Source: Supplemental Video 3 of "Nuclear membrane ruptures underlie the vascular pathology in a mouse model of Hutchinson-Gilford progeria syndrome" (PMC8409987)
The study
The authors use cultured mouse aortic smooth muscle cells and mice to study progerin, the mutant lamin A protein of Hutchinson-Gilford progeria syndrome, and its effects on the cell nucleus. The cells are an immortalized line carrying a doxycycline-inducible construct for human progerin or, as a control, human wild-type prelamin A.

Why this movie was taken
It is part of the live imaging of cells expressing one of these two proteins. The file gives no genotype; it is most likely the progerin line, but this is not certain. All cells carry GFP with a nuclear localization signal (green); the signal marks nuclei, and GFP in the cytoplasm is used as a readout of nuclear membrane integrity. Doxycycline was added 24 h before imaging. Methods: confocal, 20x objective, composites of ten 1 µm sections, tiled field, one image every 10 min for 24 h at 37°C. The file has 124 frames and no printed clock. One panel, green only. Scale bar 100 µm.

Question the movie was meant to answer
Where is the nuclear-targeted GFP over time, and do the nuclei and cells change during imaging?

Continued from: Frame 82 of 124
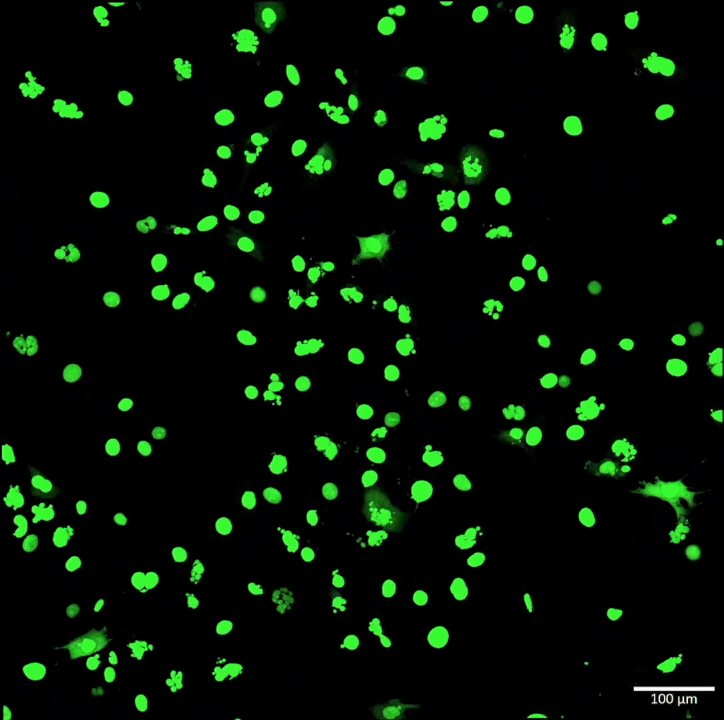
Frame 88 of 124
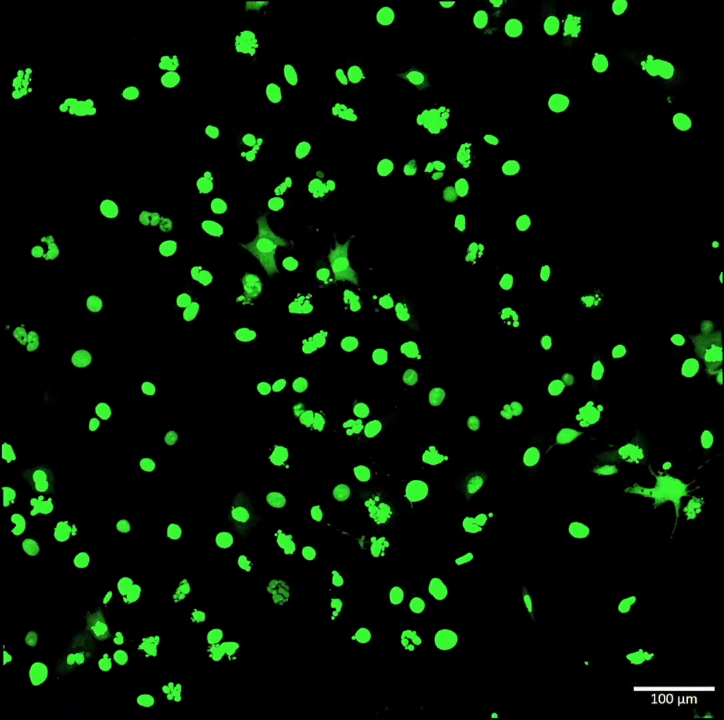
Two dim spheres now become fragmented GFP-rich nuclei, which favours faulty mitosis over simple rupture for this form. One right of centre stays round for at least 30 minutes, becomes a faint irregular body, then ends as bright beads. Another, left of centre, holds its shape as long, then within about 20 minutes turns into a larger body with lobes and side pieces. Delayed mitosis followed by import into misassembled nuclei fits this order, though chromosomes are unseen. Two spheres further right stay dim, so they may be arrested or ruptured.

The broad cell below the centre clears its haze over about 40 to 50 minutes, leaving a globular cluster; the beaded row right of centre floods its cell and clears it within about 20 to 30. Import capacity therefore survives in both.

Beside the central migrating cell, an earlier faint leak worsens as its neighbour fills and spreads around a still-bright nucleus. Loss now outpaces re-import more strongly there, probably through a persistent or reopened interphase tear.

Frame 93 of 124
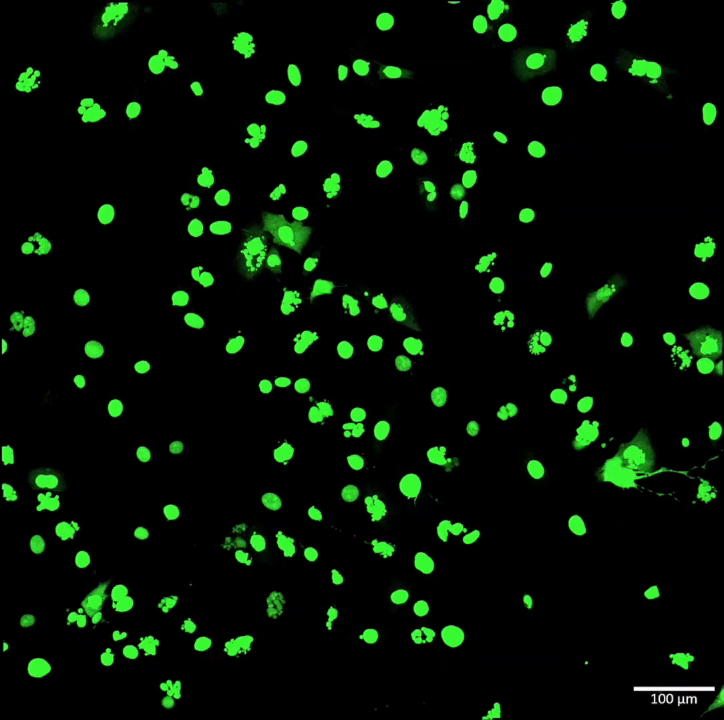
The lobed body left of centre completes its probable faulty mitosis. It resolves into many bright beads by the next image, then spreads with GFP in its cytoplasm, and the haze thins by the end. Import into numerous micronuclei while the cell re-flattens would fit. The two right-hand spheres I called possibly arrested or ruptured probably fragment too: one gives way to faint pieces that brighten into small beads, and a beaded cluster appears by the other's position.

In the lower left, a compact nucleus beside a leaking cell becomes a dim, pear-shaped body, then a sphere, and about 50 minutes later only faint fragments remain there. That could be weak micronuclear import or early death; the leaking cell itself persists.

Existing clusters still fail. A dim pair at upper left floods its cell, then regathers GFP over about 30 minutes; another right of centre floods at the end.

The central migrating cell contracts from a body with long thin processes into an evenly filled wedge, whose thickness may again hide its nucleus, while its neighbour still leaks around a visible nucleus. Near the top, a round nucleus starts leaking yet keeps its shape and brightness, suggesting a small interphase tear.

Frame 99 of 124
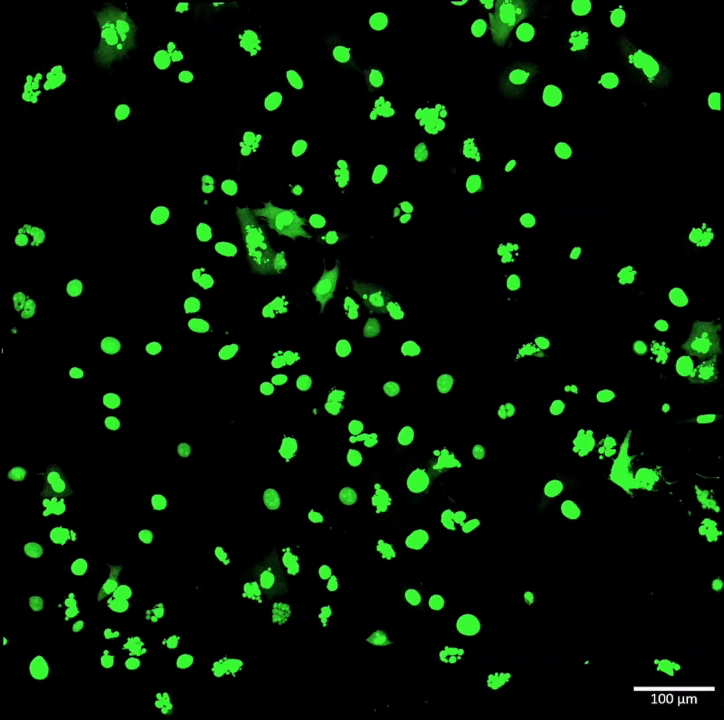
The fragmented cell near the lower left regains import, so the possible early death I raised last time is now unlikely. Its faint pieces brighten into well-defined beads by the next image and stay bright for more than an hour, as expected once sealed micronuclei take GFP back up. The compact nucleus beside them, which was already leaking weakly, becomes surrounded by a brighter, angular, hazy cell body while staying bright itself, so its loss has increased without destroying the nucleus.

A spill also comes abruptly near the bottom, where a bright, budded nucleus gives way between two images to a small, pointed, GFP-filled cell; this may be rupture, though rounding for mitosis could follow. A cell at the upper edge floods around its lobed nucleus.

The central wedge, the migrating cell, lengthens and reveals a distinct nucleus, so its thickness had probably hidden it. A filled cell on the right pulls in its long processes, yet stays diffuse.

Several dim, mottled bodies hold their form for the whole interval, about 90 minutes. These are probably interphase nuclei with little reporter, so not every dim sphere is a mitotic cell.

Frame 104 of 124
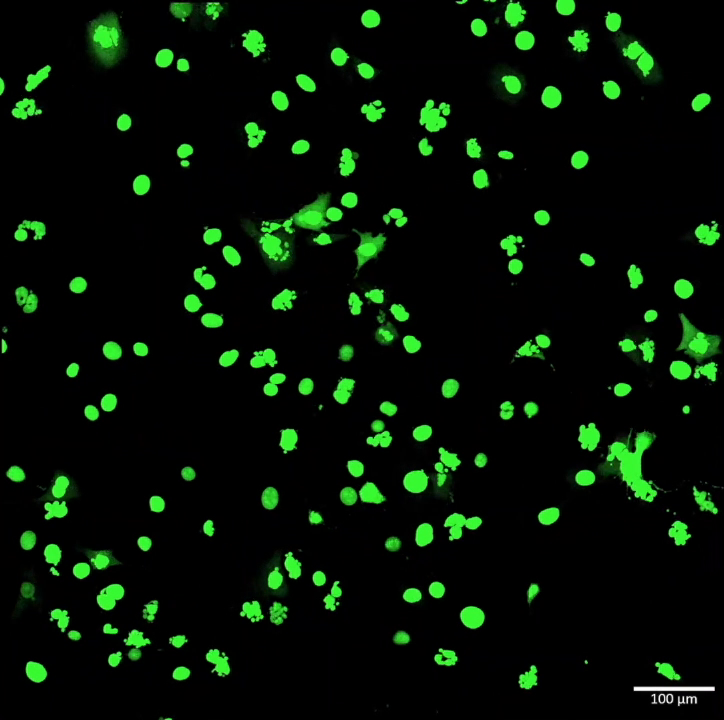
Several cells now follow the same spill-then-round sequence, strengthening the case that many dim spheres are cells entering mitosis. Below the centre, right of centre and lower in the colony, nuclei release GFP into pointed or spread cells, and about 10 minutes later spheres occupy their positions. The small pointed cell near the bottom does this too, so rounding did follow the loss I first read as rupture. The spiller below the centre was already a beaded cluster; fragmented nuclei may therefore attempt another division, although rupture and contraction remain possible.

The exit also recurs. A sphere near the right edge becomes scattered beads, then a bright lobed cluster about 40 minutes later; another below the centre gives way to a hazy cell containing bright pieces. Import into misassembled nuclei fits both.

High above the centre, a dim, mottled nucleus abruptly becomes smaller, bean-shaped and brighter. Its total GFP does not rise, so the nucleus has probably condensed or contracted, concentrating its reporter; renewed import is not needed to explain it. The two central motile cells keep leaking around visible nuclei.

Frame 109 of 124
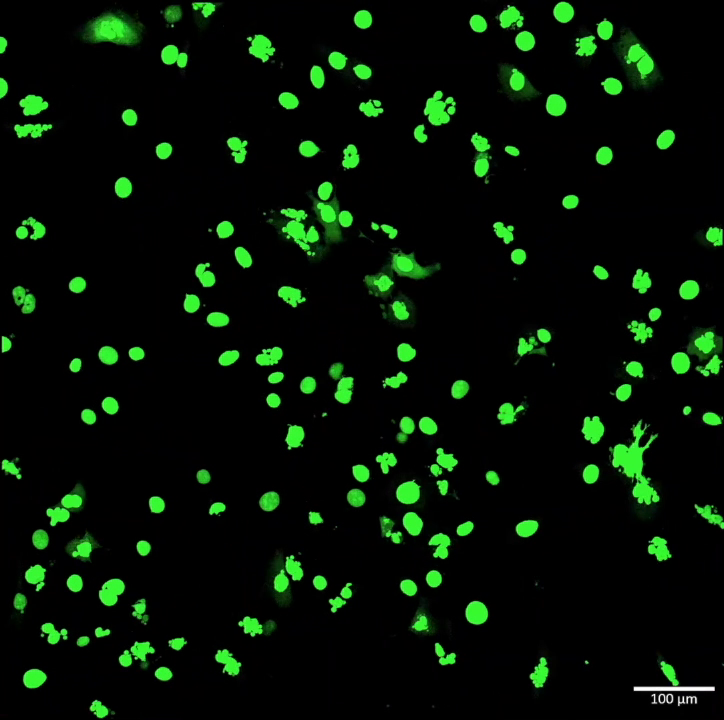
The spill-and-round sequence now reaches its exit in the small pointed cell near the bottom. Its dim sphere becomes an elongated body with a bright mass at each end within 10 minutes, as if chromosomes had begun to separate, but the beads are together again in one re-spreading, GFP-filled cell soon after. Incomplete separation followed by import into misassembled, leaky nuclei fits, although chromosomes are unseen. Right of centre, another sphere holds for 20 to 30 minutes, regains bright GFP, then scatters into beads; a third, below the centre, holds for over an hour and becomes irregular, hazy pieces at the end.

Import still works in many fragmented nuclei: the hazy cell below the centre clears its cytoplasm within about 30 minutes, leaving bright beads. A cluster above it instead dims, and later bright pieces sit there in a hazy, spread cell. At the upper left, a long-leaking fragmented nucleus loses contrast as its cytoplasm brightens, so its barrier has probably worsened.

One pointed GFP-filled cell below the centre, which had been a beaded cluster, vanishes between two images, perhaps by detachment or death. Most compact nuclei still retain GFP.

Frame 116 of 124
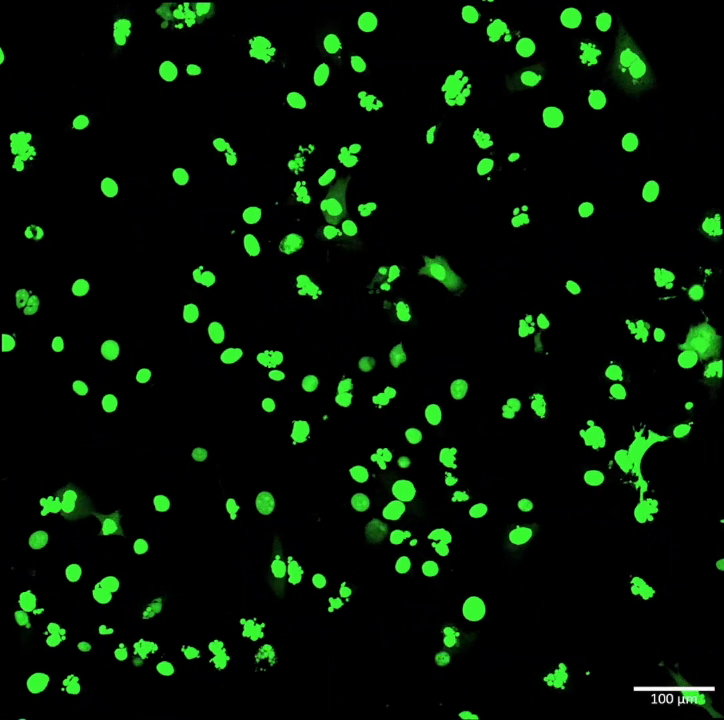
Nuclei in the upper middle and just below the centre now pass through the probable division sequence by different exits. The first, a compact, pointed nucleus, becomes a slightly dimmer sphere within 10 minutes, holds it for about 70, then scatters into two groups of beads by the next image. That long hold suggests delayed mitosis, then import into misassembled nuclei. The other spills GFP into a pointed cell, rounds up, and about 20 to 30 minutes later two dim bodies lie there; this could be cytokinesis before import resumes, although a neighbour might have moved in.

The long-leaking cell at the upper left contracts and ends as a bright beaded cluster without haze, so the worsened barrier I described last time was reversible. The re-spread cell near the bottom likewise clears most of its cytoplasm around beads.

New failures offset these recoveries: a fragmented cell at the top edge floods, a leaking cell at the right edge fills brightly, and a spindle-shaped cell at the lower right fills with GFP. The motile central cell still crawls with its nucleus visible inside a leak.

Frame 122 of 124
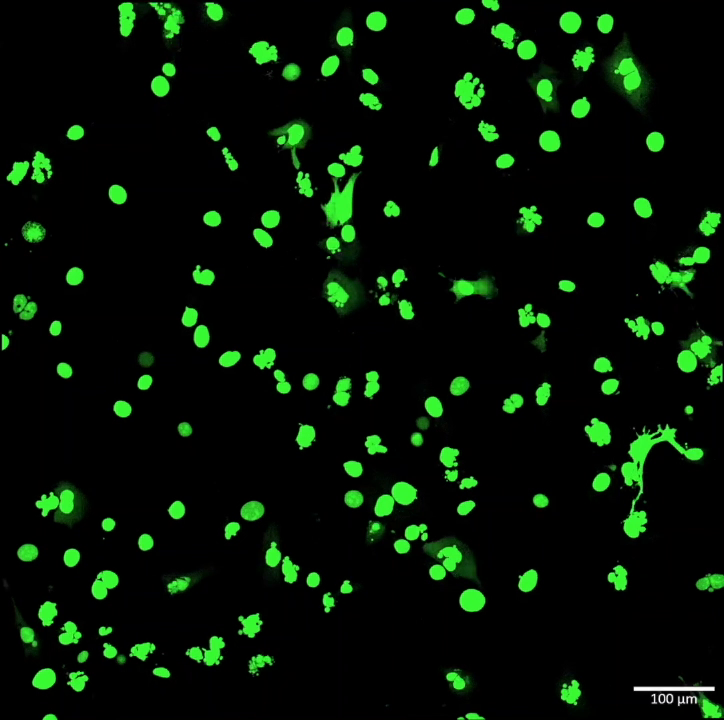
Repair and renewed failure run side by side to the end. In the upper middle, the beads left by the sphere with the long hold fill their cell with GFP, clear it by the next image to a larger bright nucleus with side pieces, then leak again 20 to 30 minutes later. Import has probably resumed behind fragile, misassembled envelopes.

Just above it, a compact nucleus spills into a spindle-shaped cell for 10 to 20 minutes before a dim sphere replaces it, again fitting mitotic entry. The two dim bodies below the centre, which I read as possible cytokinesis, appear as one body, then a dim sphere, then disappear from that site; division there now looks doubtful, and detachment or death possible. At the far left, a lobed nucleus turns into a round, mottled body ringed by small GFP-containing bits, which looks like apoptotic blebbing.

A leaking interphase cell in the upper middle, the neighbour of the migrating cell, becomes brightly filled over about 40 minutes; its barrier has probably worsened, although saturation may hide its nucleus. By contrast, the angular cell at lower left recovers a compact nucleus without haze, and lobes re-emerge in the filled cell at the right edge. The motile central cell still leaks around a visible nucleus.

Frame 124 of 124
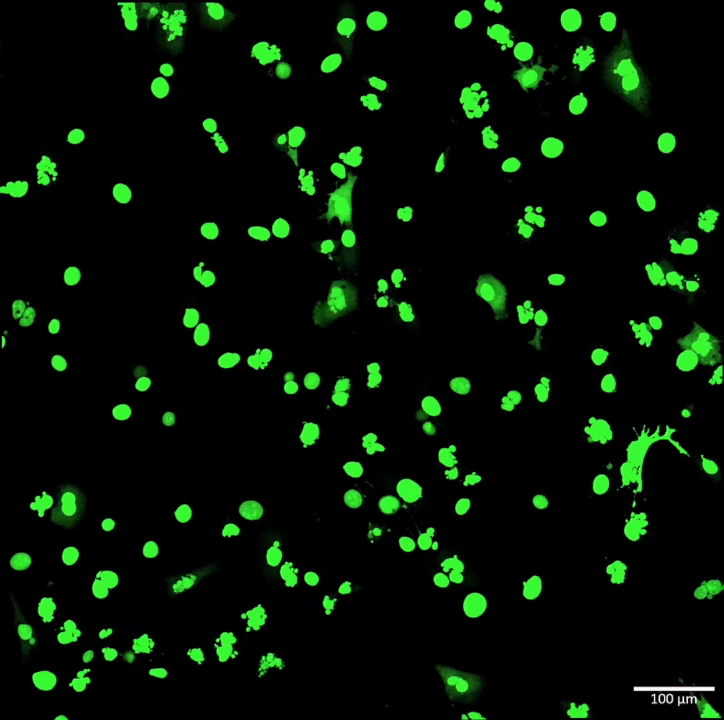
The system ends the movie with barrier loss and recovery still active. Below the centre, one of two adjacent compact nuclei floods its cell within 10 minutes, and in the last image a slightly dimmer sphere sits there with thin strands beside it, like retraction fibres. This again fits mitotic entry, though rupture with contraction is possible and the movie stops before any exit.

Import meanwhile restores confinement elsewhere. Haze disappears around a globular cluster further down and thins around the re-leaking nucleus with side pieces in the upper middle within about 30 minutes. The brightly filled cell there now shows a distinct nucleus, so saturation or thickness probably hid it, and my worsened-barrier reading is less secure.

New leaks replace these: a cell near the bottom fills around still-bright paired nuclei, and a leaking cell at the upper right brightens and contracts. The motile central cell turns and shortens with its nucleus visible. The mottled body at the far left vanishes within 10 minutes, leaving a few of its small bits, so it probably died and detached. Most compact nuclei still hold GFP; without a confirmed genotype or control, progerin's role stays unproven here.

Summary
Vascular smooth muscle cells keep NLS-GFP nuclear by importing it through pores and holding it behind a lamina-supported envelope. At the start (frame 5) most nuclei were compact and filled; a few were budded, lobed or leaking. From then on, individual cells lost the barrier between one image and the next, and many regained it within 20 to 60 minutes.

Two kinds of loss emerged. Some interphase cells leaked around a nucleus that kept its shape. Others flooded while still spread, became a dim sphere within 10 to 20 minutes, held it for roughly 20 to 70 minutes, then usually showed GFP in many beads, or only faint pieces. One sphere was followed from the flood into two spindles and then beads (frames 51 to 60), and one pair of separating nuclei stayed joined by a thin GFP thread (frame 30). That order fits mitotic envelope breakdown, poor chromosome separation and import into misassembled nuclei, although chromosomes are unseen.

Beaded or lobed nuclei accumulated: irregular outlines rose from about 5% of nuclear bodies in the first image to about 30% near the end, while the number of bodies fell from about 170 to 145. Many beaded nuclei leaked and recovered repeatedly. Few cells were seen to die, and many compact nuclei stayed intact.

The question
The movie answers this partly. GFP stays nuclear in most cells at any one time but repeatedly enters the cytoplasm of some, and recovery shows that import survives (frames 14 to 16, 68 to 71, 117 to 119). Nuclei clearly change: frames 5, 43, 71, 99 and 124 show compact nuclei giving way to beaded ones. Cells also round, spread and migrate.

Timing is approximate. Nuclei move, on average, twice as far in the mean square in 50 of the 123 steps, a regular two in five, as if images were dropped. At 10 minutes per original image the file would span about 29 h rather than 20; if it spans the stated 24 h, the true interval is shorter.

It cannot separate rupture from mitotic breakdown in many events, because there is no chromosome or envelope marker. Saturation hides weak leaks. A companion wide-field movie, also without a stated genotype, looks like a control: its nuclei rise from about 140 to 210, irregular outlines stay near 6% for most of it, and one clear division passes from dim sphere to two smooth nuclei within about 50 minutes. In the same laboratory's later work, live imaging found ruptures in 16% of progerin-expressing and under 3% of prelamin A-expressing smooth muscle cells (PMC12290114). Both make progerin the likely cause here, but the genotype is unconfirmed.

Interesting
1. Many spills precede rounding and end in one beaded cluster, with two clear daughters seldom seen (frames 33 to 45, 51 to 60, 99 to 109). Chromosome segregation or envelope reassembly may be failing. In other cells progerin delays envelope reformation and causes lagging chromatin and binucleate cells (PMC5029735), and nuclear lobulation develops mainly after division (PMC13327547). Fairly sure. Test with H2B and tubulin reporters at 1 to 2 minute intervals, and by CDK1 inhibition; rupture that persists without mitosis would be interphase.

2. Beaded nuclei leak and reseal repeatedly (frames 60 to 76), whereas ruptured micronuclei in other cells commonly stay open through interphase (PMC8605325). The pieces here may be large enough, or repaired well enough, to recover; they may also lack lamin B1. The cycling is fairly certain, the cause a guess. Test by tracking BAF, CHMP4B and cGAS, staining lamin B1, and depleting ESCRT-III.

3. One motile central cell leaks from about frame 26 to 124, over 16 h even by the shortest count, with GFP still enriched in its nucleus, and a neighbour leaks from about frame 66. Import may balance a lasting leak, or the import machinery may be weak. The persistence is fairly sure, the mechanism is not. Test with photobleaching, a larger import cargo, and disruption of LINC complexes, which link nucleus to cytoskeleton, or myosin inhibition.

